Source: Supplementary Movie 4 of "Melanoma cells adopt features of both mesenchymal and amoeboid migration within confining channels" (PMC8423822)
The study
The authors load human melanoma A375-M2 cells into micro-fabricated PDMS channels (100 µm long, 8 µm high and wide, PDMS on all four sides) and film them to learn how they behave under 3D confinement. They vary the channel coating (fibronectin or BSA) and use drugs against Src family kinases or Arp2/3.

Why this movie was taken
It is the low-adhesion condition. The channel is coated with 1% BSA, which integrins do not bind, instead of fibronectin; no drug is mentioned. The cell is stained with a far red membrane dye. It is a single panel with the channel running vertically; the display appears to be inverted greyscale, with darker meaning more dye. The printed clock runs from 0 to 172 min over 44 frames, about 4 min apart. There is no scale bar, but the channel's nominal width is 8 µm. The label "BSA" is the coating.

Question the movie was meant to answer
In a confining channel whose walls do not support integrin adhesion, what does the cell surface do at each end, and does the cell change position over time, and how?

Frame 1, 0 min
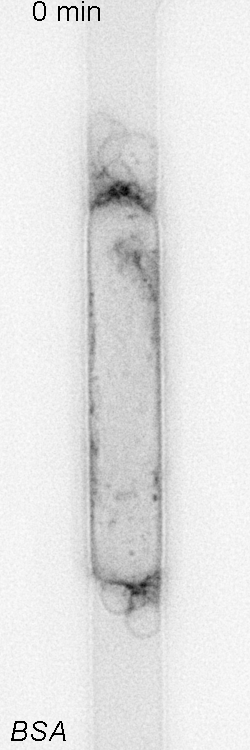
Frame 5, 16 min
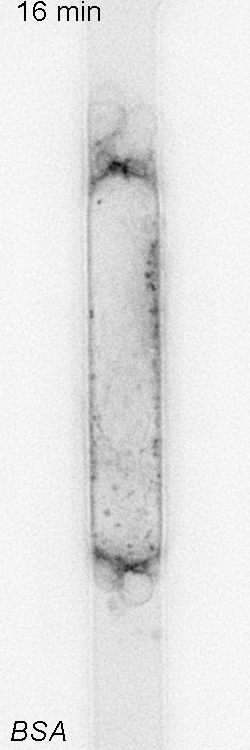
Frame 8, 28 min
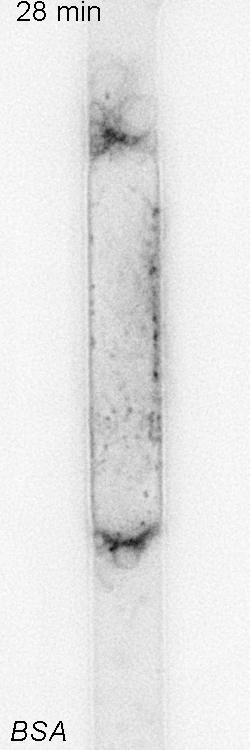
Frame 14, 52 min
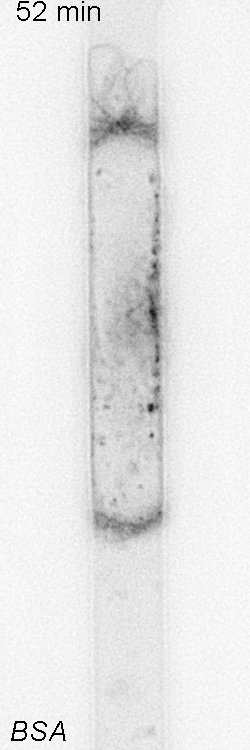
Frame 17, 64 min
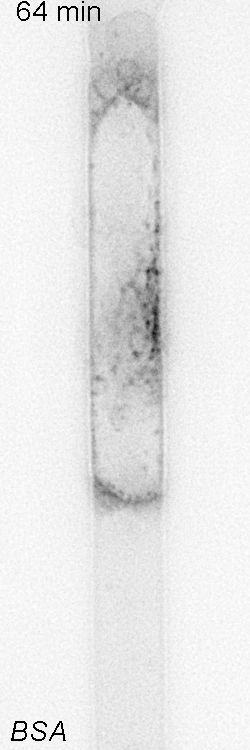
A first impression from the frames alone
The rear stops blebbing just before sustained migration begins, while the front keeps blebbing. Seen: blebs bulge from both ends at 0-28 min. Rear blebs become faint by 48 min and are not distinct from 52 min, when the rear is a smooth cup. The rear base barely moves from 28 to 44 min, then advances in almost every interval to 100 min. Front blebs persist through both the stall and the advance. The event that coincides with the switch to sustained motion is therefore loss of rear blebs, not onset of front blebs. Established: blebs are suppressed where the cortex is thick or well anchored to the membrane, and a myosin-rich rear can stabilise polarity. Inference: symmetry breaking here may be rear silencing, so that pressure is spent at one end only. The cell did drift forward at 0-28 min with rear blebs present, so silencing is not strictly required for movement.

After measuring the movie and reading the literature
Rear blebs fade as one confined cell advances
In the one melanoma cell filmed on a non-sticky coating, bubbles at the back shrank and vanished at about the time a long advance began, but that cell had already moved with them, and a drug-treated cell in the same study also travelled with bubbles at its back.

What could not be tested comes first. There is one BSA cell and one restart, frames are 4 min apart, and only membrane dye in one plane is shown. The order of events, the cause and vertical drift are untested.

A cell that cannot grip by integrins must set its front by other means. The first reader proposed that this cell starts sustained migration once its rear stops blebbing. The core picture is real in this one cell. Large rear blebs are present in frames 1-5, small ones in 8-13, and a cup from frame 14 with faint haze. Rear signal falls to 4.3 at frame 13, while front signal stays at 23-31. The rear advances 6.0 px per interval in frames 1-8, 1.0 in 8-13 and 10.0 in 13-26. Front rims survive the same dye fading.

The ordering is unresolved: the last faint bleb is in frame 13 and the first clear step is from 13 to 14. Nor is there one switch. Most rear bleb structure was lost by frame 7, during movement and before the stall; frames 4-8 ran at 8.25 px per interval; and frames 26-38 slowed to 4.4 with a smooth rear. In the finding's favour, rear signal and speed correlate negatively over frames 1-30 (rho -0.42), though both trend; within frames 1-12 the sign reverses (not significant).

In the one dasatinib cell (Movie 3), three travel phases have blebs mainly at the trailing end, at 6.5-9.1 px per interval, and trailing signal exceeds leading in 43 of 64 moving frames. This argues against rear silencing as a general requirement. It does not clear rear blebs of slowing a cell: frames with strong trailing signal averaged 7.5 against 9.2 with weak, and the leading-bleb phase ran at 9.8. Bleb side did not predict direction (circular-shift p 0.70). Drug and coating differ, so a BSA-specific role is untested. The paper itself reports trailing-edge blebs in phenotype 1 cells on fibronectin.

The paper's text and Figs 2-4 do not report rear bleb loss; Fig 4C stops at 36 min. The nearest opened paper, PMC4598863, already reports rear blebbing inversely correlated with speed in formin-mutant Dictyostelium. What remains new is one uncontrolled melanoma example.

My inference, at about 50%, is that rear bleb loss is one variable sign of a changing trailing pole that coincided with restart, rather than its trigger. Interest is low.

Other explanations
1) First reader's: rear silencing breaks symmetry and starts sustained movement (about 20%). For: coincidence at frames 13-14, front blebs unchanged, rho -0.42, slower Movie 3 frames with trailing blebs, Dictyostelium precedent. Against: earlier movement with rear blebs; rear nearly silent at frame 7 just before a stall; slowing in frames 26-38 with a cup. Needed test, not possible here: timing in many BSA cells, and local perturbation.
2) Movement causes rear smoothing (about 15%). For: most rear bleb structure was lost during movement (frames 1-7). Against: rear blebs persist during motion in Movie 3. Order at the restart is unresolved.
3) Front nearing the channel mouth aids the advance (about 10%). For: wall flare near the top edge; front bleb tips about 40-55 px from the image top at frames 13-14. Against: advance began, by eye, before the tips reached the flare.
4) Focus, fading or out-of-plane blebs as sole cause (about 5%). For: one middle plane; gradual loss of side-wall sharpness. Against: front rims visible in the same frames.

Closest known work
Nearest: PMC4598863 (opened): Dictyostelium under agar; cells lacking formin ForA bleb at the rear, and Fig 7d (legend and text read) reports an inverse correlation in time of rear bleb area and speed. Same: rear blebbing accompanies slower movement. Differs: mutant amoebae, 2D confinement. Left as new: only one uncontrolled example in a melanoma cell in a BSA channel.
PMC9337749 (opened): review; linkers such as ezrin gather at the rear, including in melanoma, and may suppress blebs there. Differs: no channel time course; in germ cells front actin enrichment comes first.
PMC4328143 (opened): contractility fluctuations polarise progenitors into stable-bleb cells. Differs: single stable bleb.
PMC10635396 (opened): monocytes in VCAM-1 channels, front blebs and a contracted rear; no rear-bleb loss in passages read.
PMC13364714 (opened): melanoma leader-bleb polarity; no rear-bleb loss in passages read.
PMC8253594, PMC4522647, PMC5051935: abstracts only.

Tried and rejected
Thresholded bleb area was set aside because the background noise it is scaled to jumps between frames (sd 1.9-3.8); its contrary late values are reported above. Mouth registration for vertical drift failed. Movie 3 end signals may include dense base, so trailing blebs were also checked by eye. A lagged correlation of -0.5 in a chosen window was -0.27 over the full record, and lag 0 was not significant by circular shift, so no correlation is claimed. Front positions after about frame 23 are meaningless because the front leaves the view. No calls remained for a check of further figures or drift.

